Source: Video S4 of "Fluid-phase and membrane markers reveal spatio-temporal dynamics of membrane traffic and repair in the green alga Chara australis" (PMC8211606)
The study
The authors load living internodal cells of the alga Chara australis with membrane-impermeant fluorescent dyes that enter with the external fluid, alone or with a membrane dye, and follow where the internalized dye goes over time, with and without inhibitors and after local injury.

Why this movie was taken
It belongs to the laser-wounding experiments. A branchlet internodal cell was incubated in 2 mM Alexa Fluor 488 hydrazide (AF488HA, green) for 5 h to label endocytic compartments, then injured with the 488 nm argon laser line at full power; the general protocol irradiates about 41 x 41 µm for 1 min. Single confocal panel, green channel only. Green reports AF488HA; residual dye in the cell wall can also fluoresce. The protocol also includes an FM4-64 membrane stain, not visible here. Frames are 333 ms apart (243 frames, about 81 s if all are consecutive); the time of the first frame relative to injury is not stated. Scale bar 10 µm.

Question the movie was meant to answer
How, if at all, do AF488HA-labelled structures behave at a laser-injured site over time?

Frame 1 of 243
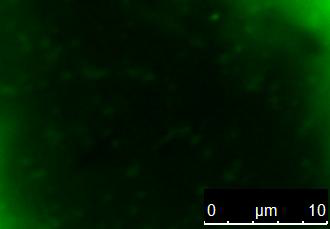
The cell is a giant Chara internode, in which a thin layer of cytoplasm lies between the wall and a huge central vacuole. In intact internodes, plastids and cortical organelles sit in a nearly stationary cortex, while myosins pull the endoplasm along actin bundles beneath it. AF488HA cannot cross membranes, so over the 5 h incubation it should have entered by fluid-phase endocytosis, making internal puncta candidate endosomes. Laser injury tests what these compartments do when the plasma membrane and cortex are damaged. In Chara cells injured by intense light, other work describes secretory vesicles and putative endosomes gathering under the plasma membrane and fusing with it and with each other (PMC4891338), so a similar response is possible here.

At this unknown time after injury, the cell holds sparse, faint AF488HA-labelled bodies, mostly about a micrometre or less across, with one brighter spot and a few short streaks several micrometres long. The streaks could be elongated compartments, rows of small ones, or bodies moving during the scan; one frame cannot decide. The bodies show no obvious gathering, and no wound wall is recognizable. The view is only about 27 by 18 µm, smaller than the area usually irradiated, so all of it may be injured cortex with the wound's edge out of sight. The diffuse signal at the flanks is probably dye held in the wall or out of focus. The dark middle may be partly laser-bleached, so weak signal there need not mean that compartments are absent.

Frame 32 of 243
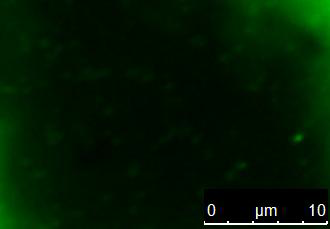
The cell shows two kinds of AF488HA-labelled structure at the injured site: a faint, stationary set, and brighter bodies that appear suddenly and hold their place. Over about 10 s, most dim spots and streaks keep their places, so the streaks are not bodies smeared by moving during the scan. They lose only about a fifth of their signal, probably to bleaching. They could be compartments held in the immobile or damaged cortex, but dye trapped in the wall would also stay put.

The bright spot seen earlier fades where it is and is gone within about 2 s, too fast for the bleaching seen in the faint set, so it probably left focus or lost dye. In the last second two bright bodies appear, one near the flank, which keeps its position from frame to frame, and one beside a faint stationary body. Neither behaves like a passenger in the stream: in an unwounded-cell recording from the same study (Video S1), streaming carries detached plastids at roughly 30–40 µm per second, which would cross this whole view in under a second. The bodies are probably endosomes surfacing from the endoplasm into a cortex where transport is stalled. The cell still shows no lasting build-up of labelled compartments.

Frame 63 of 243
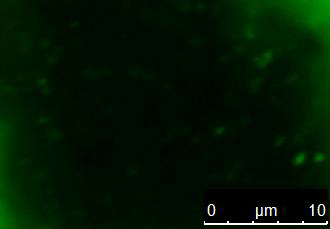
More AF488HA-labelled bodies are surfacing at the injured site, and each stays within a few tenths of a micrometre of where it first appears. One body near the left flank holds almost the same place for about 7 s while dimming, joined by a close neighbour. On the opposite flank, the bright body of the last note leaves a faint signal in place for several seconds. Two further close neighbours there keep nearly the same positions for about 2 s, and an irregular cluster has just appeared above them. No labelled body is seen crossing the site, so arrival is probably from deeper endoplasm rather than by gliding along the cortex.

Probably, endosomes are lodging where actin tracks or the cortex are disturbed, some perhaps becoming tethered. Several bodies lose half their brightness within about one to two seconds of their peak and then keep a weaker signal, while the faint fixed set fades far more slowly. Bleaching alone is therefore an unlikely cause, unless their dye bleaches more easily. Partial dye release by exocytosis or a small sinking out of focus would fit, and this channel cannot separate these. The centre still receives few bright bodies while its faint streaks persist, so the gathering is modest, mostly at one flank, and not yet evidence of wound-wall deposition.

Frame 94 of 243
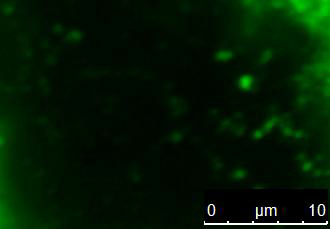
The injured site is now retaining AF488HA-labelled bodies, and some of them coalesce where they lodge, so the modest gathering of the last note has become a clear local build-up on the right flank. The irregular cluster that appeared there draws together within about 3 s into one round body and then dims in place. Two more irregular groups do the same nearby. In each case the bodies first gather brightness, then the outline shrinks by roughly a quarter to nearly a half in about a second, while the total fluorescence is kept. A focus change would not readily do this; endosomes fusing and rounding up would, although tight packing below the resolution limit remains possible.

New bodies also stop beside earlier arrivals, and several now form a crooked chain a few micrometres long. After compacting, two of the three bodies lose a third to a half of their signal within about 3 s, much faster than the faint fixed structures fade, so slow dye loss or a move out of focus is likelier than bleaching alone. Some of the faint stationary spots may be older arrivals. The upper right margin has also brightened and become granular, so its signal is probably not only wall dye, as first suggested, but partly crowded compartments. The centre remains sparse, and fusion with the plasma membrane or wound-wall formation is not shown.

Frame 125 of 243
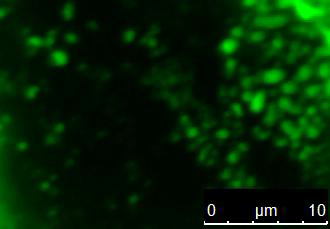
The injured site is now steadily gathering AF488HA-labelled compartments. Over about 10 s, the right-flank group grows from a short chain into a crowded bed whose edge extends toward the centre, and the number of distinct bodies across the site rises more than twofold at a fairly even pace. Many bodies keep their places while neighbours fill in, so the wounded cortex is retaining them. Probably the endoplasm beneath keeps supplying endosomes to a cortex where transport is locally stalled. A local shift of cytoplasm into focus could add to the rise, though earlier bodies stay sharp and the lower left margin hardly changes. A faint, patchy signal also spreads in the upper centre. Near the lower edge of the bed, bodies settle around a rounded pocket about 4 µm wide that stays empty, probably because an unlabelled organelle or a gap in the cortex keeps them out.

Coalescence continues. At the group's upper edge, two neighbours touch and within 2 s become one brighter, rounder body, whose area shrinks by over a quarter with almost no change in total signal. On the left flank, an irregular clump similarly becomes compact, and a hooked body within the bed rounds up in under a second. The first two then stay bright for over 3 s, so dimming after arrest is not universal. Fusion is the simplest reading, though tight clustering is not excluded. The left flank gains bodies too, while the lower centre stays nearly empty.

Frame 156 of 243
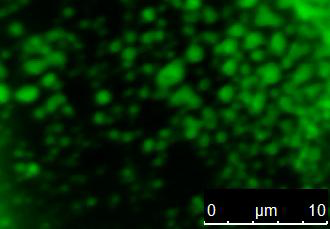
The wounded cortex now retains AF488HA-labelled compartments across most of the site, and some are probably fusing. The left flank fills fastest, within about 5 s near mid-interval, while the right flank gains more slowly. After that, bodies mostly hold their places and remodel. Near the left margin, a bright body gains material on one side, becomes lobed and about 2 µm long, and then relaxes within about 1.5 s into a smooth oval roughly 1.6 by 1 µm, which it keeps. Nearer the centre, a body stretches to about twice its width and rounds up in just over a second without losing signal. Such relaxation favours coalescing, fluid-filled membranes over rigid clumps, though crowding below the resolution limit is not excluded.

The faint upper-centre patch likewise condenses into two large bodies, the larger about 2 µm long, so it was probably a site of retention rather than trapped wall dye. Focus shift could contribute. In Chara cells injured by intense light, endosomes and secretory vesicles are reported to fuse with each other and with the plasma membrane (PMC4891338), and in sea urchin eggs internal vesicles have been seen to form a membrane patch over large wounds (PMC10161044). These enlarging compartments may do something similar here, but fusion with the plasma membrane is not visible. The lower centre gains only small, faint bodies and keeps dark gaps.

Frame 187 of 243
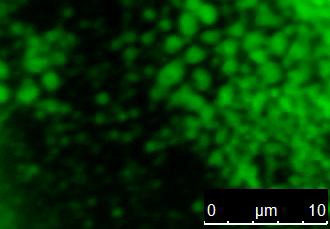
The wounded cortex is now packing its right flank into an almost continuous AF488HA-labelled meshwork, with the fastest rise in signal there so far, while its centre and lower left stay sparse or fade. Rather than a front sweeping inward, dim gaps fill among bodies that mostly hold position. The empty pocket near the lower edge is also invaded from its rim and shrinks to a narrow dark remnant. Beside it, an irregular branched patch appears within about 2 s and stays branched for over 5 s. Such patches could be tightly packed or partly fused endosomes, or dye exocytosed into a wound deposit; out-of-focus layers may add haze. The persistent dark gaps argue against general dye leakage into the cytoplasm.

Several large bodies also lodge and remain near the upper centre, so delivery continues there. On the left, one body rounds up within 2 s, and the smooth oval keeps its shape for the whole interval, as expected of a finished, relaxed compartment. Small bodies in the lower left fade, but bodies across the left and middle of the site dim together over the first few seconds. A shared cause such as a slight focus change or bleaching is therefore likelier than local release of retained compartments.

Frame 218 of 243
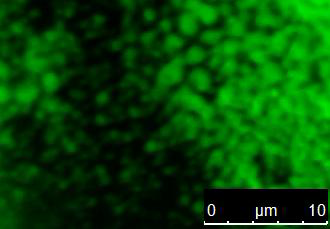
The wounded cortex has moved from rapid capture to slow consolidation. On the right flank, the AF488HA-labelled meshwork keeps almost the same pattern for about 10 s, so its compartments are now effectively immobilized while the spaces between them gain proportionally most brightness. Small endosomes could be packing the gaps, labelled layers could be building up above or below, or exocytosed dye could be spreading into a wound deposit. The branched patch at the lower edge has still not rounded up, which favours tight packing or a deposit over a freely relaxing fused compartment. The remnant of the dark pocket beside it persists, so dye is still not spreading evenly.

Large bodies near the upper centre also stay put with little remodelling. On the left, rounded bodies lose contrast because the haze around them brightens, while they themselves keep about the same total brightness. This is not a sign of dye loss; labelled material is probably collecting around, above or below them. The lower left regains some signal, and the number of small bodies in the lower centre nearly doubles, so retention is beginning to extend there too.

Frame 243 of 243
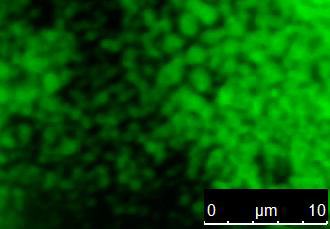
The wounded cortex is now retaining small AF488HA-labelled compartments across its formerly sparse centre, extending the increase that began in the lower centre, so slow consolidation applies mainly to the right flank. Over about 8 s, small bodies and short strands appear between the flanks and in the lower left, many keeping their places for several seconds. A body at the tapered edge of the meshwork becomes roughly triangular within about 4 s and stays angular, as expected if neighbours pack against it rather than fuse into a sphere. In the last second or so, an elongated strand joins the lower edge.

The right meshwork and large upper-centre bodies barely move, and the remnant of the dark pocket persists, perhaps occupied by an unlabelled organelle. Over the movie, then, endosomes probably surface from the endoplasm, stop, in several cases coalesce, and build an immobile, uneven layer. Slow focus drift could exaggerate this filling. Whether they fuse with the plasma membrane or release contents into a wound wall remains unresolved without a membrane signal.

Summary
The giant *Chara* internode takes up membrane-impermeant AF488HA, presumably by fluid-phase endocytosis, so its labelled bodies are probably endosomes. In intact cells, myosins move endoplasm along actin bundles beneath a nearly stationary cortex. Here the injured region goes from nearly empty to crowded with stationary labelled bodies, some of which coalesce. Times count from the first frame; the interval since injury is unknown.

For about 20 s the site holds faint, fixed structures and a few bright bodies that appear in place and dim there. From about 20 to 31 s, more bodies stop, and irregular groups on one flank draw together into round bodies. From about 28 s the number of bodies climbs steadily, and by 41 s that flank is a crowded bed. The opposite flank fills between about 44 and 49 s. By about 62 s the first flank is an almost continuous meshwork, with larger bodies lodged nearer the centre and on the opposite flank. The meshwork then barely moves while its gaps brighten, and by 81 s small bodies and strands occupy much of the formerly sparse centre. No body is seen streaming through the view, so the endosomes probably surface from endoplasm beneath and are retained by the damaged cortex.

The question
The movie answers it partly. AF488HA-labelled structures accumulate at the injured site, stop, and persist as an uneven, largely immobile layer. In the same study's Video S2, with the same dye loading, labelled bodies mostly change places between frames half a second apart; here nearly all stay put. Frames 1 and 63 show the sparse start, frame 125 the crowded bed, frame 187 the meshwork, and frame 243 the broader filling. Focus drift may exaggerate the later rise, but many bodies keep their places while neighbours appear, which supports real retention.

Several groups compact into one round body without losing total fluorescence, which makes fusion between compartments probable. The movie does not show whether they fuse with the plasma membrane or release dye into a wound wall. Both kinds of fusion are reported for putative endosomes in light-injured *Chara* (PMC4891338). Without pre-injury frames, an uninjured region of this cell or a membrane signal, it also cannot prove that injury caused the gathering.

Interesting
1. Accumulation is uneven in time and place: one flank fills first, from about 28 s, and the other about 15 s later. The view is smaller than the area usually irradiated, so the wound's edge may lie outside it. Arrested bodies may obstruct later ones, or supply may favour one side. I am confident of the pattern, but not of its cause. Wider-field imaging with labelled actin, with and without cytochalasin, would test this.

2. Labelled bodies grow by coalescence as well as by arrival. In several events between about 23 and 50 s, elongated or irregular bodies become round within about a second, and shrink in area while keeping or gaining fluorescence. Membrane fusion is the simplest explanation; close packing below the resolution limit is the alternative, and some later patches stay branched or angular. Endosomes loaded with two different dyes, followed by super-resolution or electron microscopy, could show content mixing.

3. A rounded pocket about 4 µm wide stays empty from about 31 s while bodies line its rim; after about 50 s it is invaded, leaving a dark remnant to the end. An unlabelled organelle, perhaps a plastid, may exclude endosomes, or the cortex there may not retain them. Persistence is clear; identity is a guess. Chlorophyll autofluorescence and z-stacks would test it.

